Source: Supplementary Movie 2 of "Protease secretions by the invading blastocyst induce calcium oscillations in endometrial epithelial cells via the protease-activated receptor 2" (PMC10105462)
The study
The authors ask how the lining of the uterus senses proteases, such as trypsin, released by the early embryo. They study calcium signals in mouse and human endometrial cells and in pieces of mouse uterus.

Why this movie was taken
It is one of a set of ex vivo recordings of uterus from non-pregnant mice. GCaMP3 (green, brighter when intracellular calcium rises) is made in all cells expressing the progesterone receptor, including the uterine epithelium. The horn was opened lengthwise and a fragment fixed with its inner lining towards the objective. Spinning-disk microscope, 10x air objective; the methods describe correction for tissue movement. Single panel, no clock or scale bar in the frames shown; frame interval not given. From the file order, the fragment was probably incubated with 2-furoyl-LIGRLO-NH2, a selective agonist of protease-activated receptor 2 (PAR2). The file is unlabelled; the other movies use trypsin, standard bath solution, or calcium-free solution.

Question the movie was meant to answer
What does the calcium signal in the intact uterine lining do over time in this condition, and where?

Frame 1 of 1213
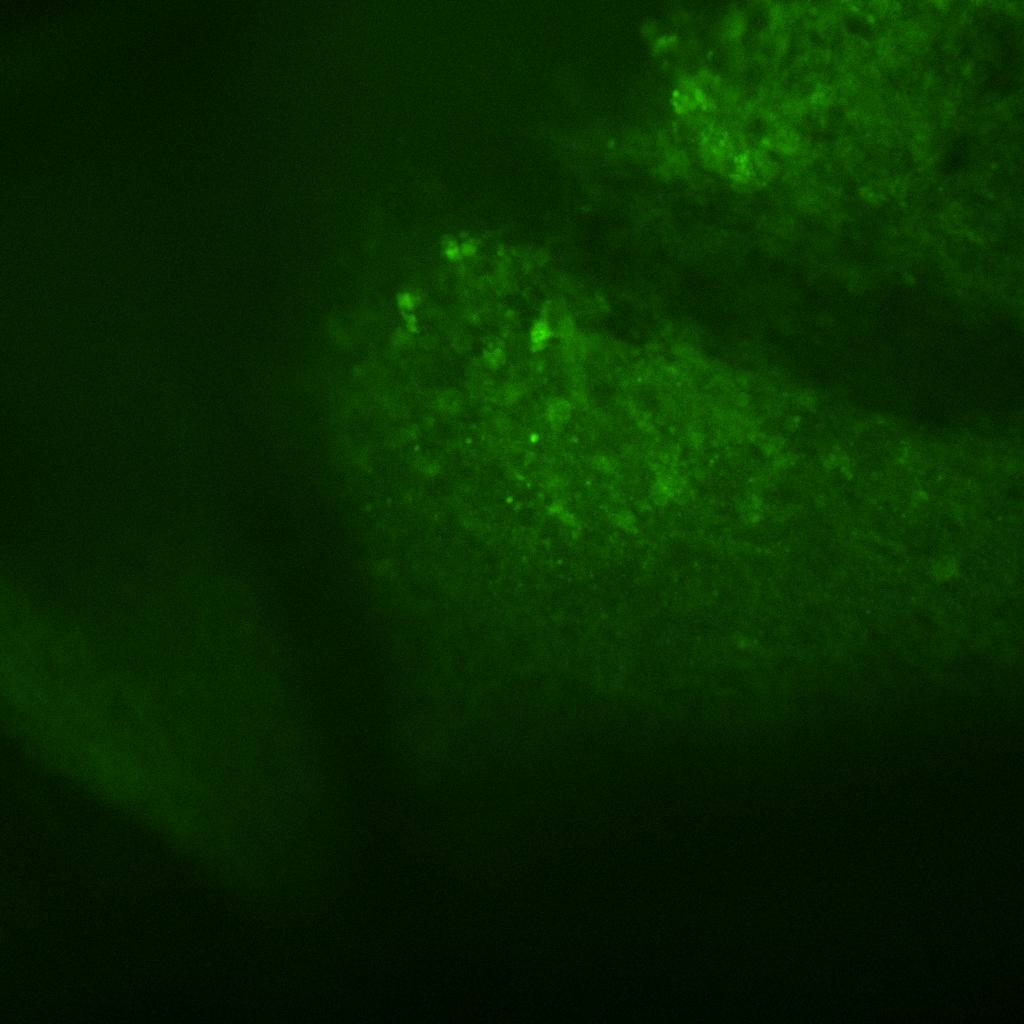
The inner lining of the uterus is a single sheet of luminal epithelial cells thrown into folds over stroma, with smooth muscle beneath. It is the first tissue an embryo meets. Embryonic trypsin-like proteases can cut PAR2, exposing a tethered ligand that activates the receptor. In other epithelia PAR2 works mainly through Gq and phospholipase C: IP3 releases calcium from the endoplasmic reticulum, and entry across the plasma membrane then prolongs the rise. The agonist probably used here mimics the tethered ligand, so it tests PAR2 without proteolysis. In intact tissue the question is also whether cells fire alone or pass the signal to neighbours, by gap junctions or released ATP.

At this moment most of the lining appears to be near rest: GCaMP3 is dim and fairly even across the two folds in focus, while the tissue between and beyond them lies out of the focal plane. A few cells and small clusters stand out near the fold edges, most clearly at the tip of the central fold. They may be caught in a spontaneous calcium rise, or be damaged, calcium-loaded cells left by dissection, or simply express more sensor. One frame cannot separate these: transients should fade, whereas damaged or high-expressing cells should stay bright. Nor does it show whether agonist is already present.

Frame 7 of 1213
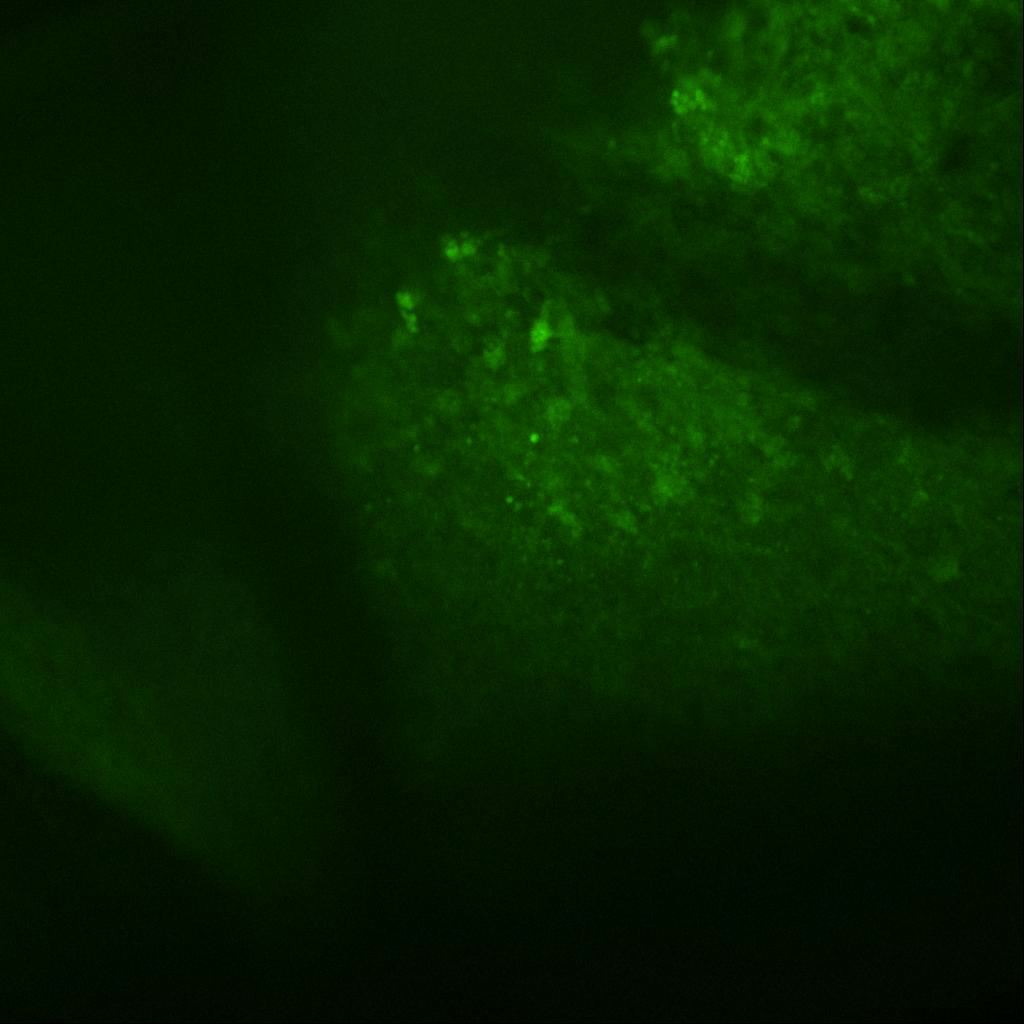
The lining stays at rest over these six frames: no cell switches on or off, and no calcium rise starts or spreads along either fold. The clusters at the tip of the central fold and along the edge of the neighbouring fold keep the same shape and the same contrast with the cells around them. That leans slightly towards calcium-loaded, damaged cells or high GCaMP3 expression rather than brief spontaneous transients. With the frame interval unknown, though, a slow or sustained rise would look the same over so short a stretch.

GCaMP3 dims by about 10 to 16% everywhere, including in the out-of-focus tissue, and most of the loss comes in the first few frames. Such a uniform, decelerating drop is more likely early bleaching or settling illumination than a fall in calcium, which should differ from cell to cell. If PAR2 agonist is already present, it is not producing a visible tissue-wide response in this interval; otherwise this is simply the baseline.

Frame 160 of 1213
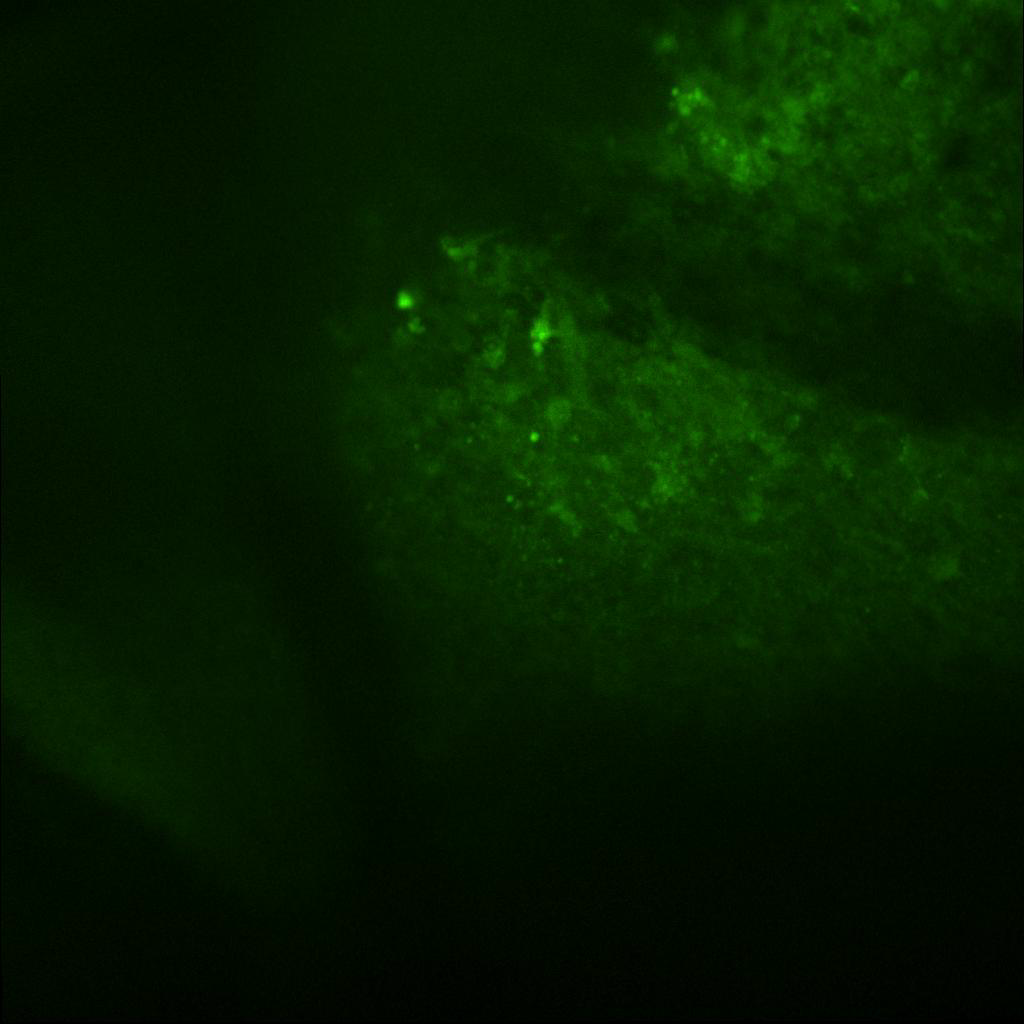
Attached cells in the neighbouring fold are already firing brief, local calcium rises while most of the lining stays near rest. A group inside that fold brightens within a few frames of the start and is back to baseline by about frame 30. A narrow, curved strip of cells beside a small dark pit, perhaps a gland mouth, then rises by roughly a third between frames 18 and 37. The rise begins at the end of the strip away from the pit and reaches the other end about six frames later, so here calcium does seem to pass between adjacent cells, though not beyond the strip. Fast onset, prompt recovery and unchanged tissue shape fit store release followed by pumping; nothing yet says whether it is spontaneous or driven by PAR2.

At the tip of the central fold, one cell more than doubles its signal within about ten frames of frame 130, peaks near 145 and is still among the brightest in the field at the end. So abrupt a rise in a cell that keeps its place suggests a calcium rise, although it also becomes rounder, as an injured cell might. Its neighbours do not follow. The nearby cluster at the fold tip dims and loses its lobed outline, probably as loose or damaged cells rearrange.

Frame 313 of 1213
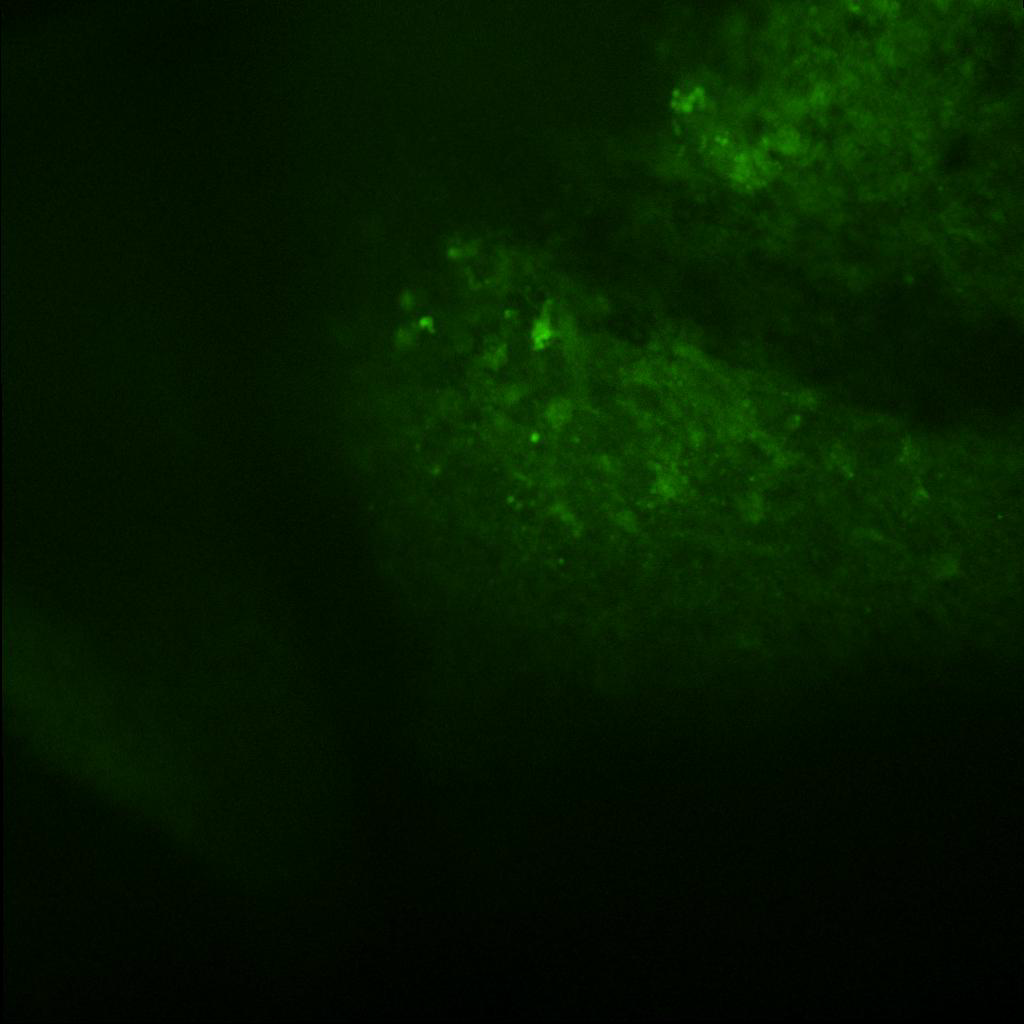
Several small groups of attached cells in the neighbouring fold now fire in turn, each for a few tens of frames. A group at that fold's tip, slightly out of focus beside the bright cluster, rises by about half near frame 170. The interior group active near the start fires again near 210, and the strip beside the pit repeats near 230, once more starting at the end away from the pit. Another patch near the fold margin follows near 260. Return to the same sites argues against drift or focus and suggests cycles of store release and refilling. In cultured human uterine epithelium trypsin causes such oscillations, sustained by store-operated entry, but irregular spontaneous activity also occurs there (PMC8381647).

The bright cell at the tip of the central fold loses its high GCaMP3 signal early and stays dim in place, as expected when pumps clear a brief calcium rise. A cell or fragment just beside it moves and changes shape, brightens gradually and then jumps near 305. A diffuse, rounded cell touching it brightens at almost the same moment, so these two may share a signal or a movement. No wave crosses either fold. The larger cluster further back stays bright, which still favours damage or high sensor expression.

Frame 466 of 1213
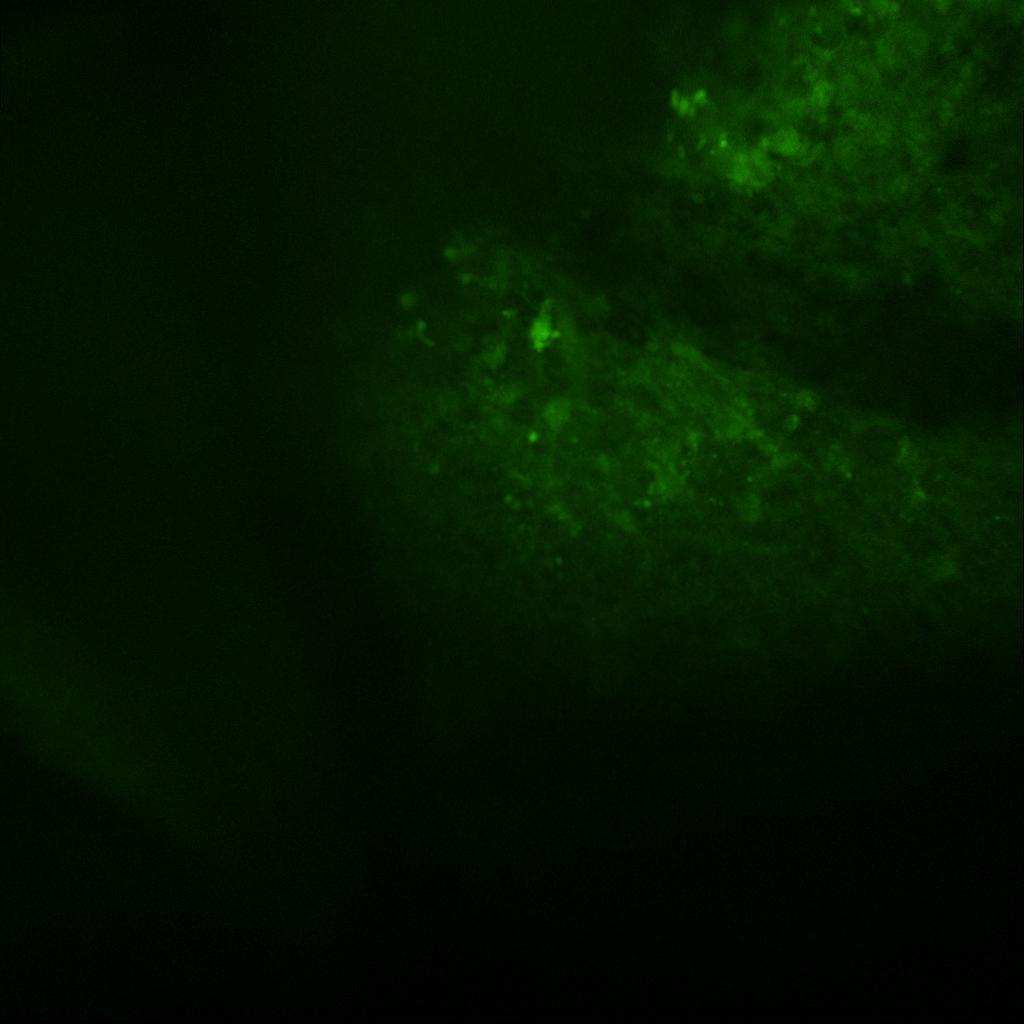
Single groups of attached cells keep firing on their own schedules, now on both folds. The group at the tip of the neighbouring fold repeats its rise near frame 330, about 160 frames after the last, with a similar fast rise and prompt recovery. At nearly the same time a small group in the interior of the central fold brightens by about a third, recovers, and brightens again between 410 and 450. Repeats at fixed sites favour repeated release and refilling of calcium stores over damage; the two folds firing together once could be chance.

At the tip of the central fold, the second cell or fragment dims early in the interval and then stays low, drawing out into a thin, curved outline, while the diffuse cell beside it fades too. Its calcium may have been cleared by pumps into the endoplasmic reticulum and out of the cell, but because its outline changes it could equally be a loosely attached cell turning or moving out of focus. Another small spot at the fold tip brightens briefly near 440.

The larger cluster further back and the small round spot on the fold surface stay bright, which suggests lasting calcium overload or high sensor content. No rise spreads across a fold.

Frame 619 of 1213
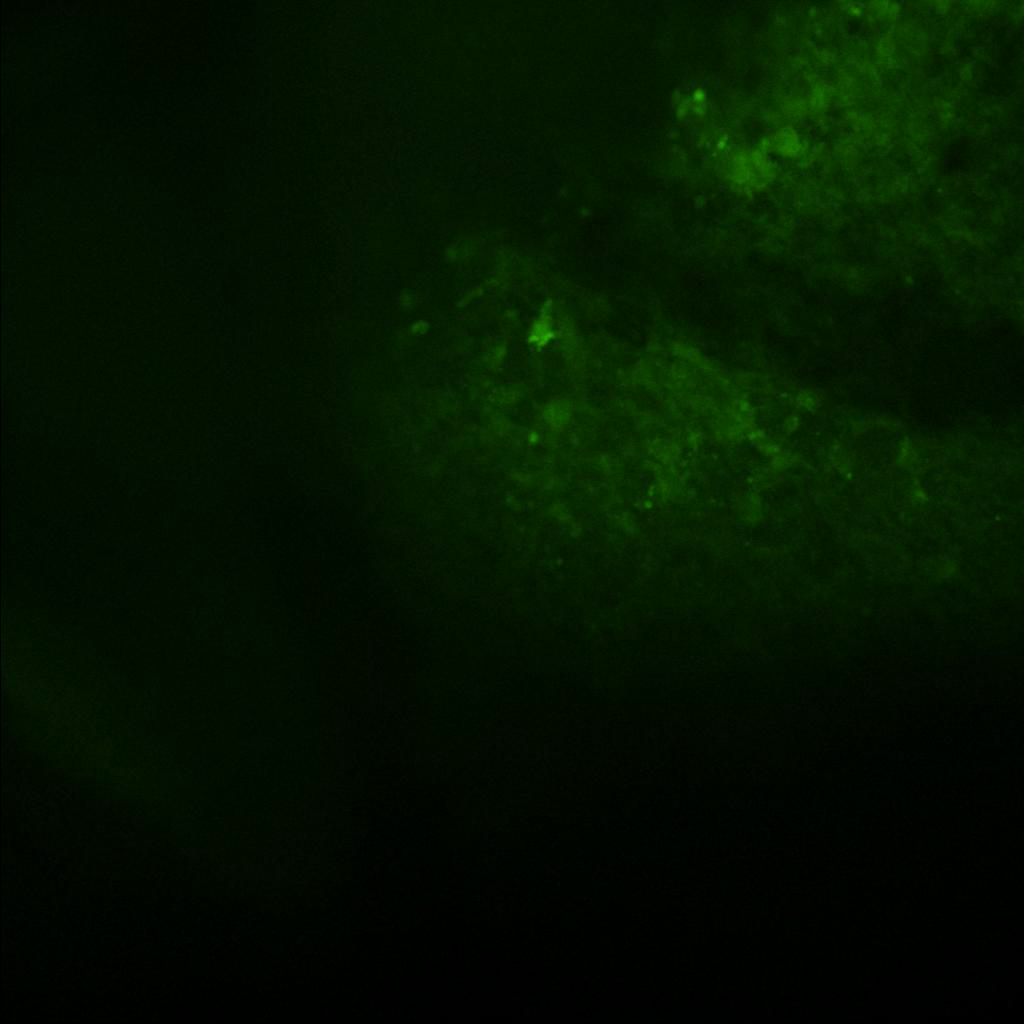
Attached cells in the neighbouring fold repeat their local calcium rises. The group at the fold tip fires near frame 505, about 175 frames after its previous rise, and the strip beside the pit fires near 518, again spreading over about four frames from the end away from the pit. A further interior patch brightens by about 30% near 570. The same sites, the same direction along the strip and intervals of a few hundred frames suggest that each group has its own slow calcium cycle, with cell-to-cell transfer confined to the group.

At the tip of the central fold, by contrast, shape changes dominate. The thin, curved cell or fragment stretches into a longer strip around the middle of the interval, then draws together into a compact oval. A faint bent strand a little further along the fold edge straightens into a slender process and stays. Repeated lengthening and rounding suggests a live, loosely attached or crawling cell; a strand of mucus or shed cell material shifting in the bath could look similar.

At the edge of the neighbouring fold, one lobe of the bright cluster fades while the other becomes a compact spot. Both folds and the out-of-focus tissue dim together, which fits bleaching. No wave or tissue-wide rise appears.

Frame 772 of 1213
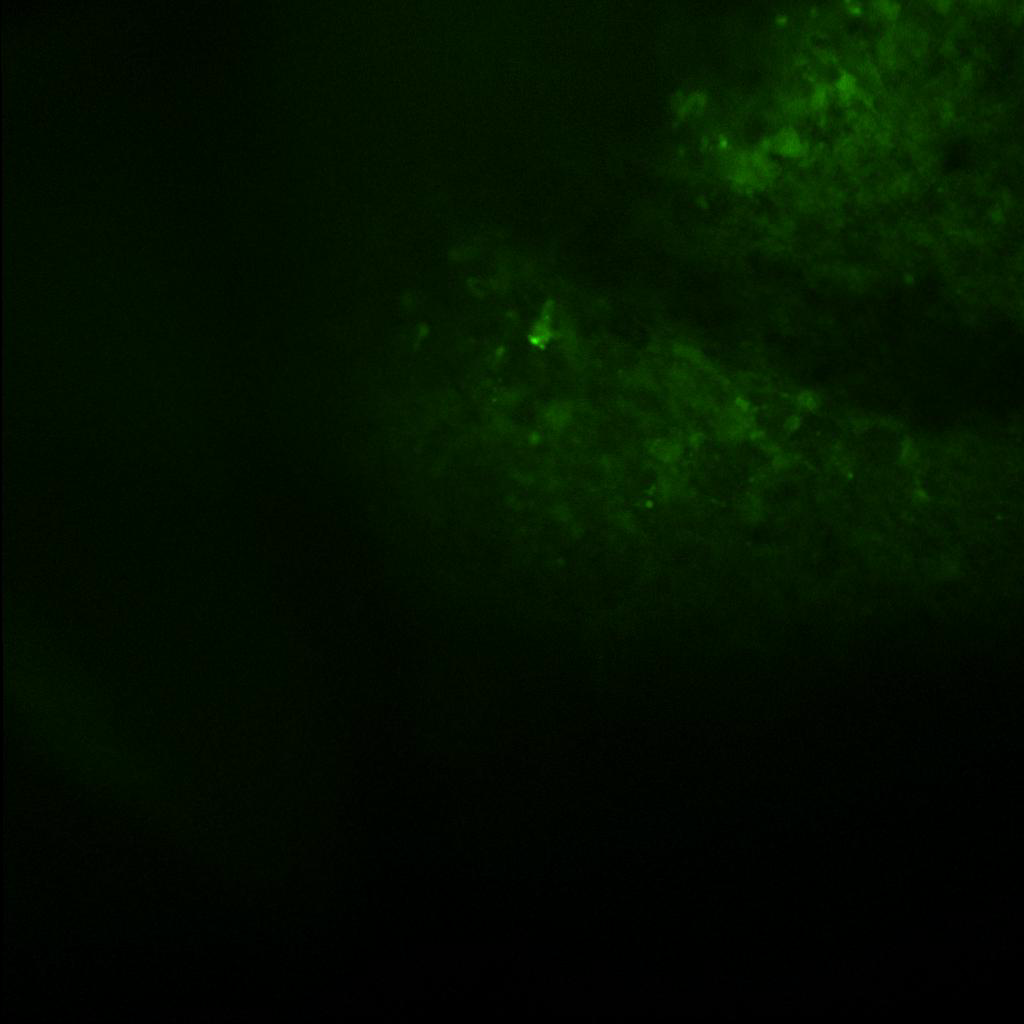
The neighbouring fold goes on firing local rises, now with two groups in this interval. The group at its tip fires weakly near frame 700, about 190 frames after its last rise. Just before the end, the interior group that fired near the start and again near 210 switches on within about six frames and rises by about half, while the surrounding sheet changes little. The tissue around it keeps its shape, and its long, unequal gaps differ from the steadier rhythm at the fold tip, so the groups appear to be timed separately. Store release is the likely source, whether spontaneous or driven by PAR2. On the central fold a patch in the interior slowly gains contrast over its surroundings, which could be a slow calcium rise or a change in focus.

At the tip of the central fold, the compact oval cell thins and dims again, and the slender process shortens in steps and ends as a small, faint hook. This repeated remodelling still suits a motile or loosely attached cell, or drifting mucus. The persistent bright cluster further back concentrates its signal at one end, without recruiting neighbours. No tissue-wide response is visible.

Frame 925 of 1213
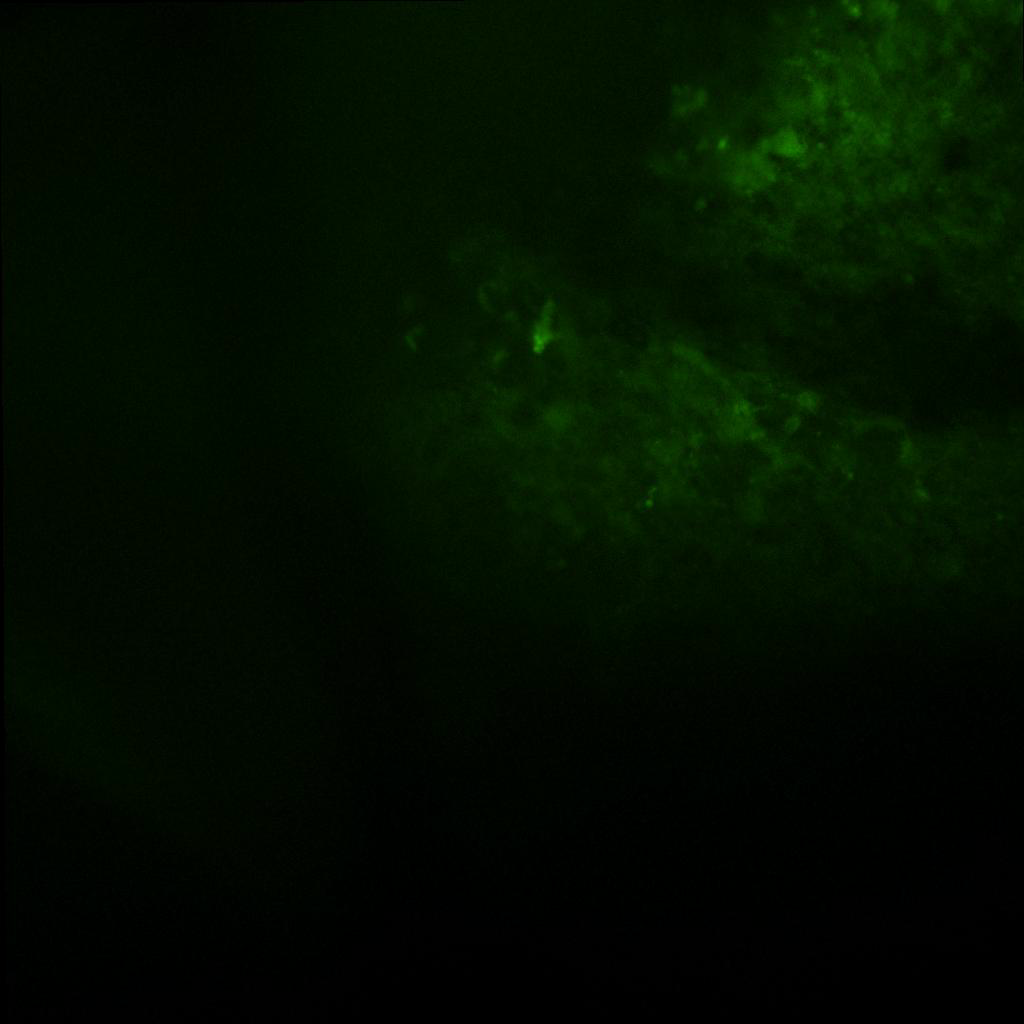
The interior group of the neighbouring fold returns to the level of its surroundings by about frame 800, as expected when released calcium is pumped away. As it recovers, the strip beside the pit fires near 792, spreading over about five frames from the end away from the pit, and cells at that starting end fire twice more by themselves, near 830 and 870. A rise can therefore start there without crossing the strip. The group at the fold tip is rising once more at the end of the interval, about 220 frames after its last rise.

On the central fold, the interior patch peaks near 796 and falls back by about 830, probably a slow calcium rise that is then cleared. The small round cell nearby behaves differently: bright since the start, it disappears within about six frames near 830. So abrupt a loss fits a detaching or rupturing cell better than pumping.

The persistent cluster behind the fold tip stays bright, but its signal breaks into granules at one end and then spreads along a narrower, longer shape. The oval cell at the tip becomes a small V while the process beside it stays hooked; loose or damaged cells are probably rearranging. Both folds dim through continued bleaching. No wave crosses the sheet.

